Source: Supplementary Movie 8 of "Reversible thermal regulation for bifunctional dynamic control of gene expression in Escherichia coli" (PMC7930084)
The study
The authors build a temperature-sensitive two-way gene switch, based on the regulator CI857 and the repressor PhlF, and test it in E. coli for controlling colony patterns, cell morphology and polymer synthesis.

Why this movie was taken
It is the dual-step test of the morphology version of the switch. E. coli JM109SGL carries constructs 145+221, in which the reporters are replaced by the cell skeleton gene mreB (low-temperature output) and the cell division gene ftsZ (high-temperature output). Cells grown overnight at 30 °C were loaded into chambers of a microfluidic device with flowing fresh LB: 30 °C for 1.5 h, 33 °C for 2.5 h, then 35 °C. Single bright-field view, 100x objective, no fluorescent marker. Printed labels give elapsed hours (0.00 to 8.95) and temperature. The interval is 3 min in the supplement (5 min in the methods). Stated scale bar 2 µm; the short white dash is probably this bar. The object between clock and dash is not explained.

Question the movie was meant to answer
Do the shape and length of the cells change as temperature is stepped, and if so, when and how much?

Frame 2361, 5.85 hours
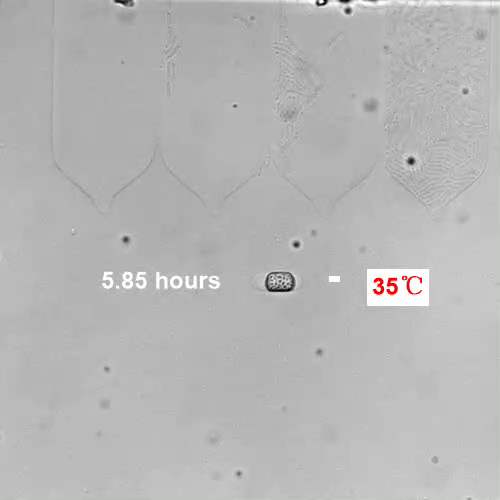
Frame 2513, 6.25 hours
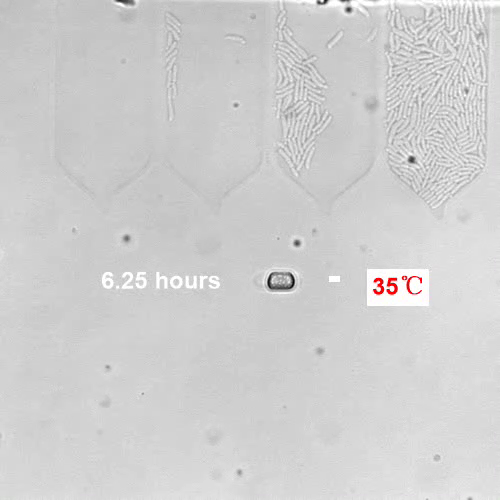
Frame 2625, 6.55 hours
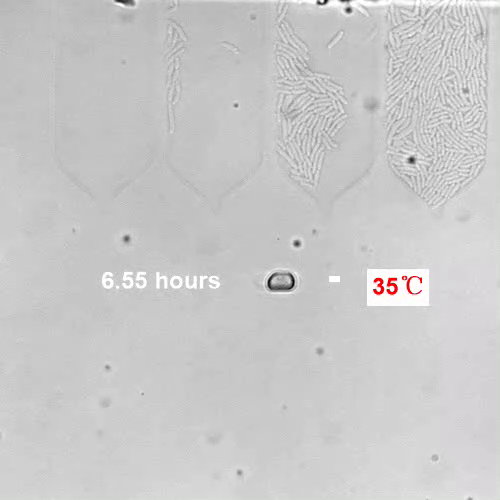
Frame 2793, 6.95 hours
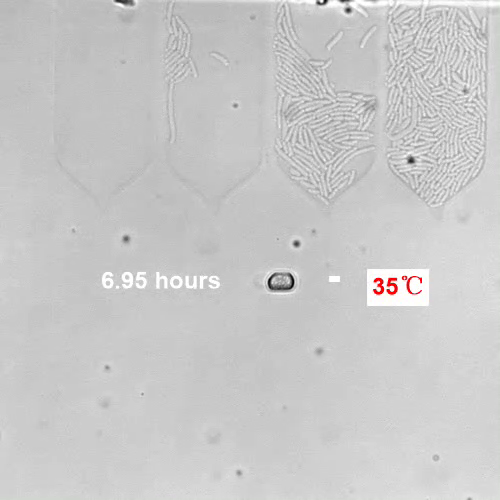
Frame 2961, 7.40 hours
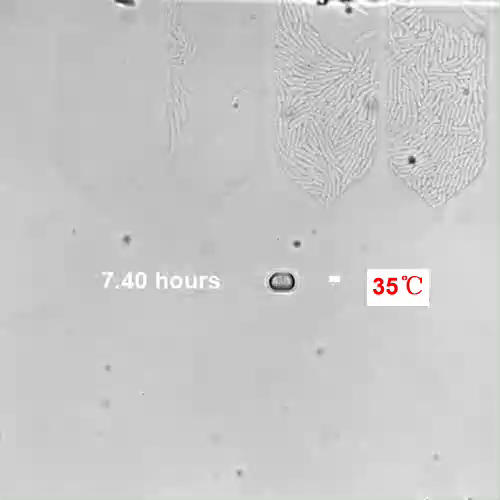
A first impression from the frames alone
Two chambers at the same temperature appear to hold rods of different length. Seen: from about 6.15 to 6.95 hours many rods in the second chamber look about 4-5 µm long, while those deep in the first chamber look about 2.5-3.5 µm. The contrast is still visible at 7.70-8.45 hours. Earlier notes found overlapping typical lengths, with only the longest cells differing, so a difference in averages is not established. Inference: if real, temperature alone does not set length. Local nutrients, crowding or time since colonisation could adjust the FtsZ/MreB effect, or packed cells could divide at smaller size. The filament response may then need open, well-fed space, and the dense clone may hide it.

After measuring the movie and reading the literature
Emptier neighbouring chamber comes to hold longer bacteria
In one movie, rods in a later-filled chamber become somewhat longer than rods in the first-filled chamber at the same temperature; the authors already say so and blame crowding, a cause that this movie neither proves nor rules out.

The engineered bacteria should lengthen at 35 °C. The first reader noticed that two neighbouring chambers, at the same temperature and in the same picture, seemed to hold rods of different length.

The difference is there, but later and smaller than described. After 6.75 hours the later-filled chamber had the higher length-weighted mean in 18 of 20 sharp frames, by about 15%, with the median almost unchanged. From 6.1 to 6.75 hours it led in 5 of 6 frames, by very little. Earlier it did not lead: 2 of 11 frames at 4.4 to 5.5 hours and 2 of 4 at 5.6 to 6.1. Hand estimates agreed in size, 2.2 against 2.9 µm; all 8 windows from the later chamber exceeded 6 of 7 from the first. They were not truly blind. Six changed settings kept the order. All this is one pair of chambers, and repeated frames show the same cells.

The cause is untested. The tests it needs cannot be run on this movie: many chambers, tracked founders, growth rates and a strain lacking the switch. One test that I could try, length against local packing, was uninformative in both chambers because the packing measure saturated; in the sparse third chamber denser places were not shorter.

Timing gives weak guidance. The first chamber read the same before and after it filled, 12.3 and 12.3 to 12.5 px. The second lengthened while filling and stayed longer for over an hour once full, and late on it matched the sparse third chamber. These facts do not suit simple crowding, and I slightly prefer a difference in chamber history. Against me: the second chamber's early cells were not longer; its excess weakens late; both less full chambers ended longer; movie 6's fullest chamber reads shortest, and movie 7's packed chamber reads shorter than its neighbour, though it is full of very long filaments. Tip cells are shorter in both chambers. The first chamber was almost full only 1.2 hours after the step, so crowding could have blocked a delayed response.

The source paper already makes the point. It says that minor elongation was probably due to the saturated population, since longer cells were easier to see in neighbouring chambers with fewer cells, and cites this movie. Figure 4d and its copy in the peer review file do not split chambers. The nearest other paper opened, PMC5493932, links slow growth to lower aspect ratio in slits.

What is left is a count by chamber and a caution: in three movies chambers differ at one temperature, and the crowding explanation remains untested.

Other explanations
(a) Crowding or depletion of nutrient or oxygen holds chamber 1 short (authors and first reader), about 35%. For: both less full chambers became longer; movies 6 and 7 lean this way; slower growth lowers E. coli aspect ratio in a slit (PMC5493932). Against: chamber 1 did not shorten on filling and chamber 2 did not shorten for over an hour when full. Not excluded: chamber 1 was almost full by about 5.2 h, only 1.2 h after the step, so crowding could have blocked a delayed lengthening. Depth in chamber 1, late: 13.8, 13.7, 13.1, then 10.7 px at the closed tip; chamber 2 15.9, 15.0, 15.6, 11.4. Shorter tip cells fit depletion, or tip geometry. The local-packing test was uninformative in chambers 1 and 2 (measure saturated at 1.0); in chamber 3 denser places were not shorter (rank correlation +0.09, n=974; sparse/middle/dense 11.9/17.3/12.1).

(b) Retention: long cells lodge in, or short cells leave, open chambers, about 15%. For: isolated long cells in open parts of chambers 2 and 3. Not tracked.

(c) Focus, tilt or joining of touching rods, about 10%. For: chamber 2 has lower contrast; blur raises lengths (12.1 to 13.6 in chamber 1). Against: below chamber 2's 15.0; hand windows agree. No focal stack exists.

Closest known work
Nearest: PMC7930084 (source, opened): same movie, same observation, same crowding explanation. What is left here is the count by chamber and over time, and the failure of chamber 1 to shorten on filling.
PMC5493932 (passages opened): E. coli in 15 µm slits has lower aspect ratio when growing slowly (median 2.8 in LB, 2.4 in minimal medium). Same link between growth conditions and shape; no FtsZ/MreB switch, no comparison of neighbouring chambers.
PMC7228966 (passages opened): position in microfluidic chambers changes gene expression and growth; not cell length.
PMC13018629, PMC9518899, PMC10853785 (abstracts only): cell volume along the growth curve; growth feedback on circuits.

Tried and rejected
The first tracing method fragmented rods and missed many; replaced. The first time course gave no output, most likely because it ran out of time; rerun on every second time point. Out-of-focus frames were excluded from paired tests. Contrast, blur and thresholds do not remove the difference. Local packing could not be resolved in chambers 1 and 2. Corrections to my first draft: six changed settings, not seven; pooled-rod p of 3e-5 replaced by the window-level 0.014; the third chamber and the crowding direction of movie 7's traces were left out and are now given. Searches found no closer match.

